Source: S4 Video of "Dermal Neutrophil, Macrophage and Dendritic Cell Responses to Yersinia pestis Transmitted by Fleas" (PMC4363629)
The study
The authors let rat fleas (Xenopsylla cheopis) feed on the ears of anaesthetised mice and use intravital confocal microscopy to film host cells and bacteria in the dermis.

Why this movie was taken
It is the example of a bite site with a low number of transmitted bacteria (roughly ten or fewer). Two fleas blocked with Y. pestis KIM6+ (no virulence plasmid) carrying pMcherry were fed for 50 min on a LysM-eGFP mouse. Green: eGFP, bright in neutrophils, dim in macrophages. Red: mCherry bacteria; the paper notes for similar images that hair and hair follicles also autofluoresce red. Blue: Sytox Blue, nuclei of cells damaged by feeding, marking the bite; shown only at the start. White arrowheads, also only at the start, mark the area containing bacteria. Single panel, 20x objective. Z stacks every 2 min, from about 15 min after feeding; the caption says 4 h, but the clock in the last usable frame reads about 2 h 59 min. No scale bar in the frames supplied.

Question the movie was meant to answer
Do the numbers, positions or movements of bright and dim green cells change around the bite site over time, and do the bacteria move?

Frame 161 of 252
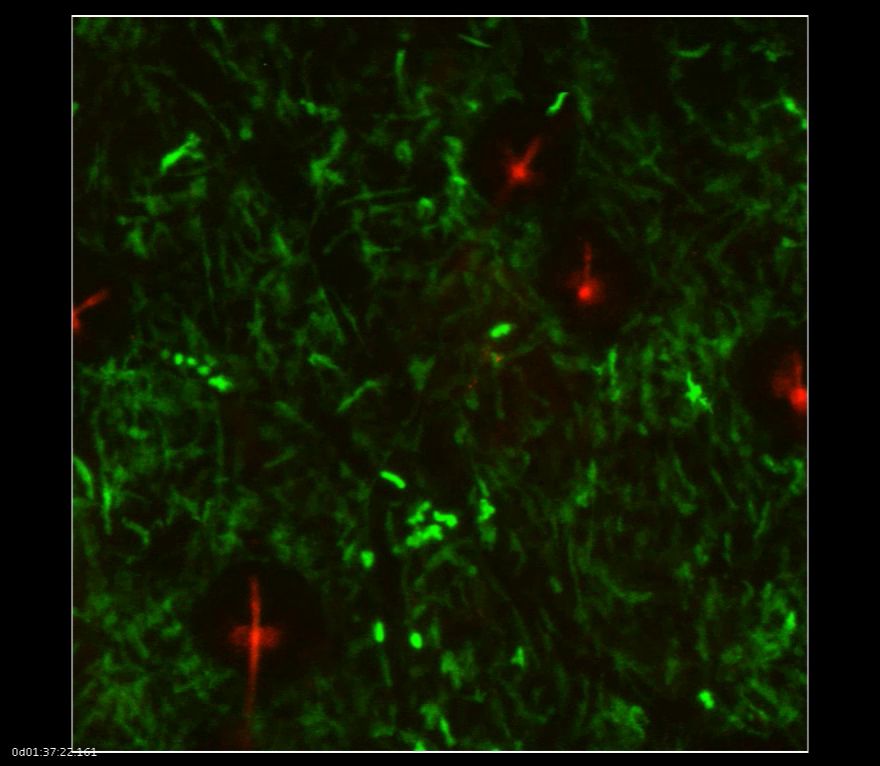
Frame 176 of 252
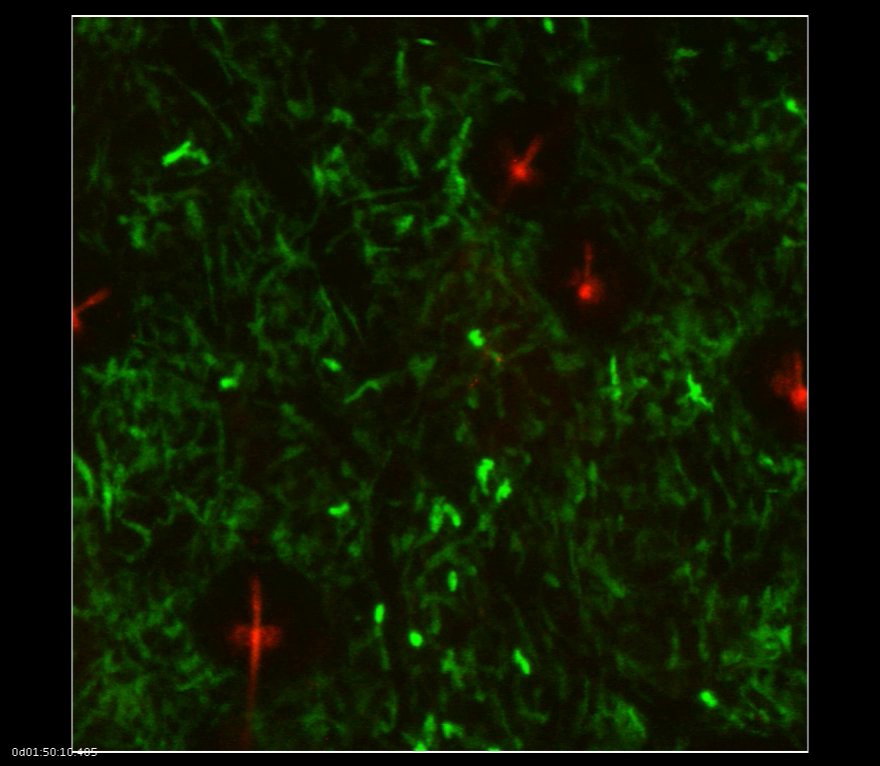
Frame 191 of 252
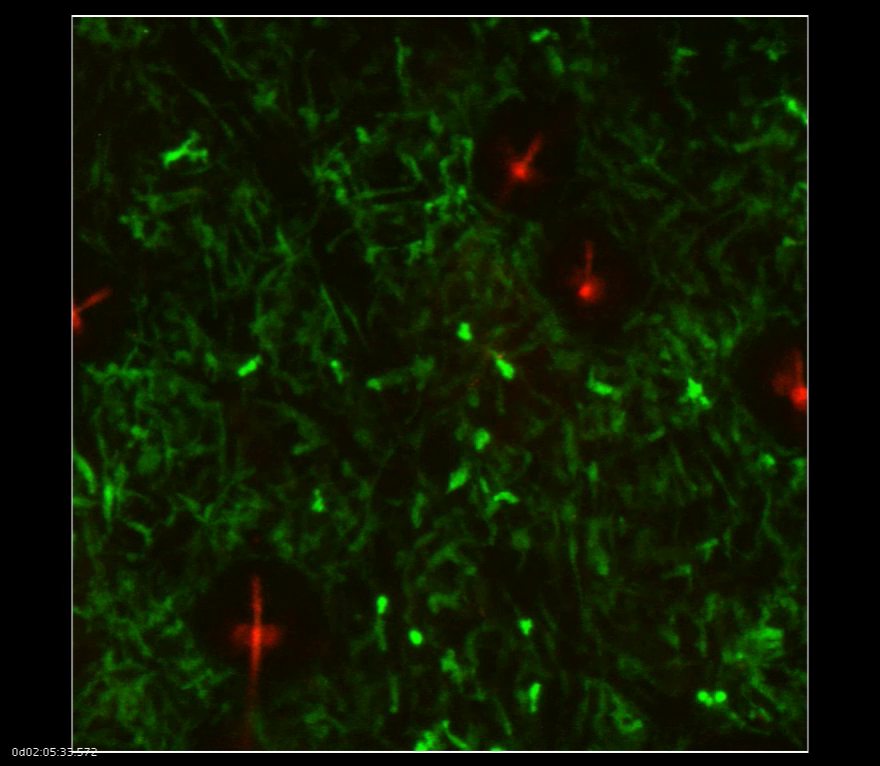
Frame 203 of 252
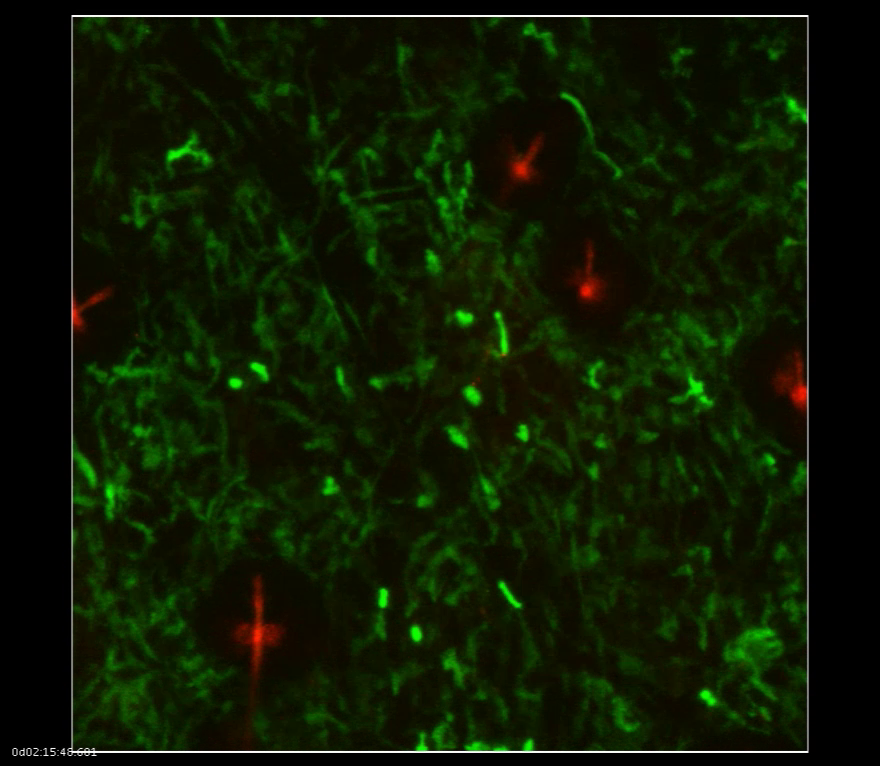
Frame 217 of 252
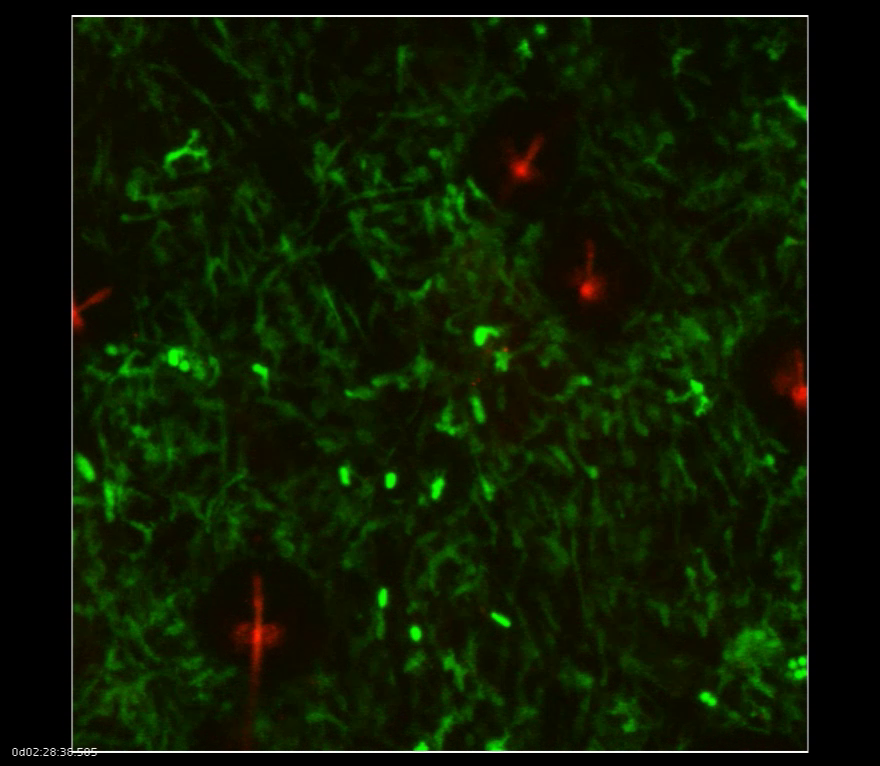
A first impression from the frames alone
Dim LysM-eGFP cells close in from all sides, starting before the second neutrophil arrives. Seen: the initially cell-poor surround of the bite fills with dim and intermediate cells, which form a ragged ring by the end. The notes place the first slip before neutrophil recruitment at 115-125 min. Established: resident macrophages can extend toward or surround small lesions in other tissues. Inference: these cells may sense the wound directly instead of following neutrophils, although monocytes or dim neutrophils could be included.

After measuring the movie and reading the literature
Dim skin cells gather around a flea bite
In this movie faintly green cells, which the paper identifies as mostly resident macrophages, start creeping toward a flea bite after roughly 70 to 125 minutes of imaging, a gathering the authors already describe.

What is untested comes first: no individual dim cell was hand-tracked, there is no unbitten LysM-eGFP movie, no flea bite in a neutrophil-depleted mouse, and no marker of cell type. Cause is therefore open.

What is seen is a real gathering. The skin around this one bite starts sparse in dim cells. With drift removed and bright neutrophils masked, dim area within 38-115 px rose from 0.16 to 0.37, in 8 of 8 sectors, most on the northern side away from the neutrophil patch. Rings farther out fell, and discs away from the bite did not gain. Inward flow is absent at 20-60 min and peaks at the bite after 100 min. Of 123 points seeded 100-300 px away, 47 moved more than 20 px, 41 toward the bite and 3 away; 76 stayed closer to where they were. Neighbouring points are not independent.

The timing claim is weak. By a threshold, 2 of 8 sectors (N at 69 min, E at 91 min) precede the second neutrophil, which comes within 100 px at about 100 min; the other 6 follow at 111-142 min. A hinge fit orders N and E differently, and the strongest early flow is in the south-west, on the neutrophil side. One neutrophil is at the bite throughout. 'Before the second neutrophil' is thus partial, and direct wound sensing cannot be decided.

Other movies are mixed. Convergence is clear at the central focus of an uninfected-bite movie (S1), though not at its two other damaged foci, and at a neutrophil-depleted needle site (S8), at centres chosen on the main bacterial cluster. S5 has inward flow but falling dim area; S2 shows none at 2 of 3 foci and erratic flow at the third; S3 is filled with bright cells. Bacteria were not needed in S1, nor many neutrophils in S8, but each is one movie.

The source paper already reports dim macrophages migrating toward flea bites, names the S1-S5 Videos, and includes the depletion test. Its Figs 1, 3 and 4 show start and end images without plotting this movement. What is left is a measured delay at one bite: a small addition to a reported result.

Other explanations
1. Drift, tissue contraction or focus shift: about 0.05. For: the field drifts and hair signal falls. Against: stationary cells beside moving ones, local convergence, near rings gain while far rings lose.
2. Dim cells follow signals from neutrophils, including the one already present: about 0.45 as a contributor. For: timing in 6 of 8 sectors, early SW flow on the neutrophil side, and neutrophils already at both converging flea bites. Against: S8 still converges.
3. A meaningful share are monocytes, dim neutrophils or unmasked edges of bright cells: about 0.4. For: intermediate compact cells late, early SW flow beside neutrophils. Against: many ramified cells already in place. No marker decides.
4. Cells rising from another depth as the main cause: about 0.1. Against: in-plane streaks.

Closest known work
Nearest opened paper: PMC4363629, the source. Same movie, same cells, same inward migration, and a depletion experiment at a needle site. Left as new: a measured lag and filling curve for one bite. PMC7660907 (opened by keyword only): dermis-resident macrophages and neutrophils at sand fly bites; the passages seen did not address directed macrophage migration. PMC8648768 (search result only): cites Uderhardt 2019 on resident macrophages cloaking microlesions; that paper was not opened, and the recalled difference (process extension within minutes rather than body migration after an hour) is a lead from memory. PMC6107286 (search abstract only): macrophage LTB4 in skin infection, a candidate signal.

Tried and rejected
First flow script returned nothing; rerun at half scale. An outward-travelling start of motion had no consistent order with distance in S4, S1, S8 or S5. The claimed lead on the far side is not robust: threshold, hinge fit and sector flow disagree. Global brightening and drift were rejected. Innermost flow at 170 min was slightly outward (-0.034). Speeds left in pixels because the figure-based scale estimates differ. Hand tracking not done.

